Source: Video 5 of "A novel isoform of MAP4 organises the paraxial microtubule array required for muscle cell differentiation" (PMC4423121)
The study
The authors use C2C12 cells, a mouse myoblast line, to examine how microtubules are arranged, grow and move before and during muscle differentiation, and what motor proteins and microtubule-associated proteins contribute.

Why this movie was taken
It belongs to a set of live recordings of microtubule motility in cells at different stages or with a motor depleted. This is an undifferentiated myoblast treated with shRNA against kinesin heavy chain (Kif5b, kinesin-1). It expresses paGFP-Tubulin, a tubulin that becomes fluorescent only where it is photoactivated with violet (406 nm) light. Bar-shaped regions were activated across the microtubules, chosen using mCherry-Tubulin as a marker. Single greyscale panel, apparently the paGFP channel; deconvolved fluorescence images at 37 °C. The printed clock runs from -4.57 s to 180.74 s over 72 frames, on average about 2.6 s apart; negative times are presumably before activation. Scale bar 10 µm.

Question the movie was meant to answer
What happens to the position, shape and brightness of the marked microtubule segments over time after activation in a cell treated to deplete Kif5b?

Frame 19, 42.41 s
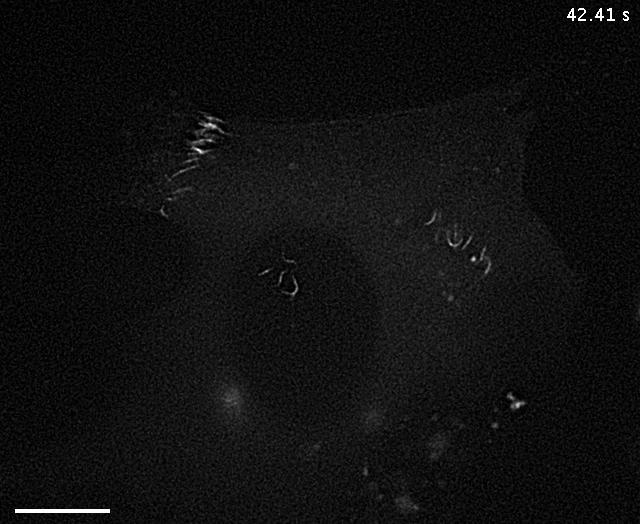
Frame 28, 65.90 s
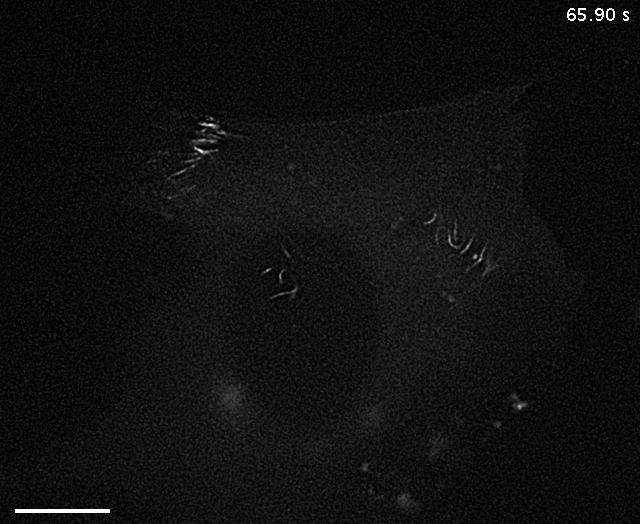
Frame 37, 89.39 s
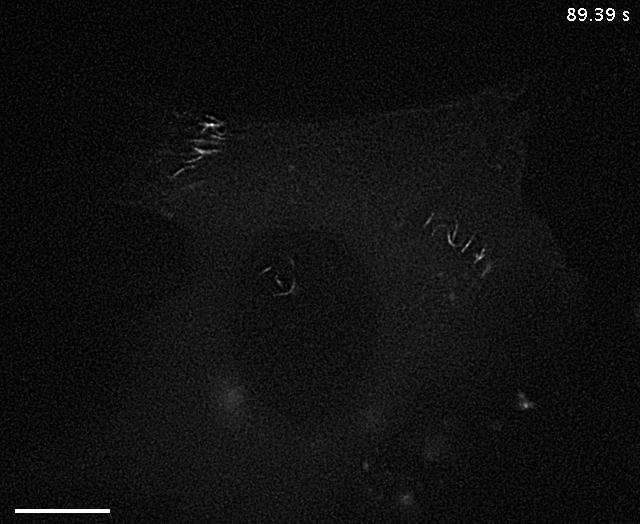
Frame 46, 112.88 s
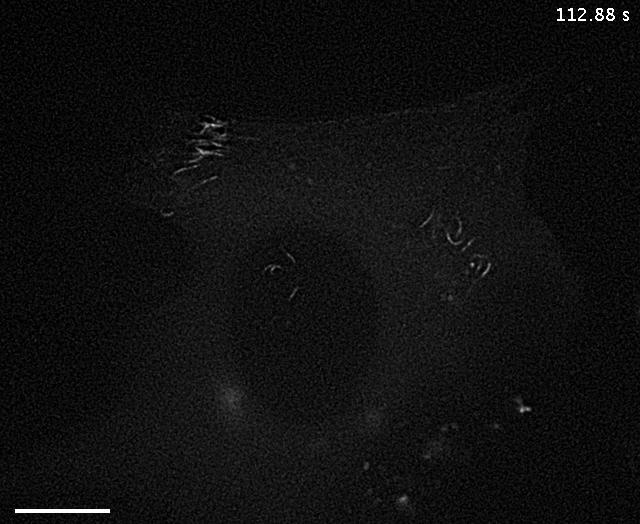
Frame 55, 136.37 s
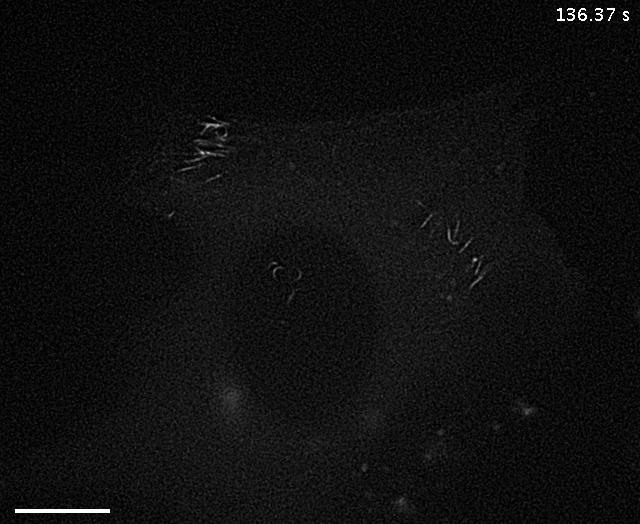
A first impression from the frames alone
All three clearest escaping marks move toward the cell interior. Seen: the two left-bar marks advance about 4 µm each, and the short right-bar piece about 2 µm before it is lost. All leave on the interior-facing side, and no comparable outward slide is clear. Inference: random-polarity sliding should send marks both ways. If these filaments are plus-end-out, anchored dynein would push them outward, so inward motion would instead need an anchored plus-end motor (residual Kif5b or another kinesin), reversed polarity, antiparallel sliding, or coupling to inward actin flow. About 2.5-3 µm/min is within the range known for actin retrograde flow in other cells. Three marks are too few to establish a bias.

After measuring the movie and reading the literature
Marked microtubule pieces slip inward in Kif5b-shRNA cell
In one muscle precursor cell treated to remove the motor kinesin-1, the three marked microtubule pieces that clearly left the marked bars went towards the cell centre, but three events in one cell can be chance, an untreated cell shows some inward lean too, and the cause was not tested.

The tests that would settle the cause could not be run: no polarity marker, no actin channel, no measure of remaining Kif5b, no second Kif5b-shRNA cell. What follows is about one cell.

This myoblast had bars of tubulin lit up across its microtubules. Three of three firm escapes go towards the cell interior, a count that chance alone would often give (p = 0.25). The best is the lowest oblique segment of the left bar. Both its ends advance while it stays 1.7 µm long, so the filament is carried along rather than growing. It covers 3.95 µm between frames 18 and 60, fastest in frames 30-48, then stops. The short right-bar piece advances about 2.2 µm in 26 s and fades; a spot 1.1 µm further out afterwards may be a return, which would be outward motion. The third, missed by the reader, is the lowest right-bar cluster at about frames 50-62. The left bar's faint inner streak is inward too, but a tenth as bright as its neighbours and as likely to be new growth. No comparable outward escape appears in kymographs that do show them in the control.

Both bars also shift inward as a whole, by 1.3 and 0.6 µm, while the nucleus does not follow. This is patchy; the right bar's shift comes mainly from two of five parts. A granule near the left bar moves slightly outward, and the left cell edge could not be tracked well, so local shape change remains possible.

Other movies argue against a Kif5b-specific reading. The control cell shifts inward in four of four bars by 175 s, though one bar had not done so at 120 s and late signal there is poor; it also sends marks outward. The dynein-shRNA cell shifts in none of three. One cell each cannot carry either contrast.

My best guess, about 40%, is uneven inward displacement, possibly actin-coupled, plus a few slides; chance direction of ordinary slides is nearly as likely. The reader's motor logic agrees with PMC4790857, the nearest paper I opened, but nothing here tests it.

The source paper prints the left bar in Figure 1E without arrows, counts movements above 0.5 µm and scores direction only as paraxial or looping. I found no inward/outward score. Figure 1 supplements were read as captions only. Scoring inward and outward slides across the paper's 17-51 patterns per condition, with polarity markers, would settle it.

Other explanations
(a) Separate slides by residual Kif5b, another plus-end motor, or antiparallel sliding, all inward by chance: about 35%, nearly level with the favourite. For: bursts, constant segment length, still neighbours, residual slides reported after knockdown, p = 0.25. Against: net bar shift in both bars.

(b) Inward bias caused by Kif5b loss: about 5%. For: outward escapes seen in control, not here. Against: 3-4 events, one cell, control leans inward too; losing an anchored plus-end motor should reduce inward motion of plus-end-out filaments (inference).

(c) Dynein-dependent inward lean: about 5%. For: 0 of 3 bars shift in the dynein-shRNA cell. Against: one almost immobile cell; anchored dynein on plus-end-out filaments should push outward.

(d) Local cell-shape change near the left bar: about 10%; the left edge was not tracked reliably, so not excluded.

(e) Growth or focus: excluded for the oblique segment (both ends move, constant length), about even for the faint streak.

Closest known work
Nearest opened: PMC4790857. Photobleached marks in LLC-PK1 cells; bends form mainly by plus-end-directed transport; dynein inhibition removes the bias, myosin inhibition does not. Same: direction of marked segments and motor logic. Differs: cell type, no Kif5b depletion, known polarity. Left as new: only that 3 of 3 firm escapes in one Kif5b-shRNA myoblast were inward.
PMC4423121 (source, opened): same cell and bar printed, sliding frequency and speed plotted, no inward/outward score found.
PMC12582565 (opened by keyword): KIF5B-driven sliding in beta cells; no inward/outward score found in the passages read.
PMC2139796, Waterman-Storer and Salmon 1997 (unavailable; title only, from the PMC4790857 references): actomyosin-based retrograde flow of microtubules; probably closest in kind.
PMC2695801, Bicek 2009 (unavailable; title only): anterograde transport.
PMC4739764, PMC3762337 (abstracts only): cortical dynein against kinesin-1 in neurons; dynein slides antiparallel microtubules.

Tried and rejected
Stage drift: rejected as too small, at most about 2.4 px. Uniform inward flow: rejected as the whole explanation. Growth for the oblique segment: rejected. Outward escapes: none comparable found. Faint marks outside the left bar at f3-15, about 5 µm from it, may move slightly inward but lie near noise: not counted. Blob centroid, chunk centroids where marks vanish, and the y250 edge estimate were unreliable and carry no weight. Correction to my first draft: its control and dynein-shRNA ranges were late positions, not shifts from 8 s; shifts are now given.

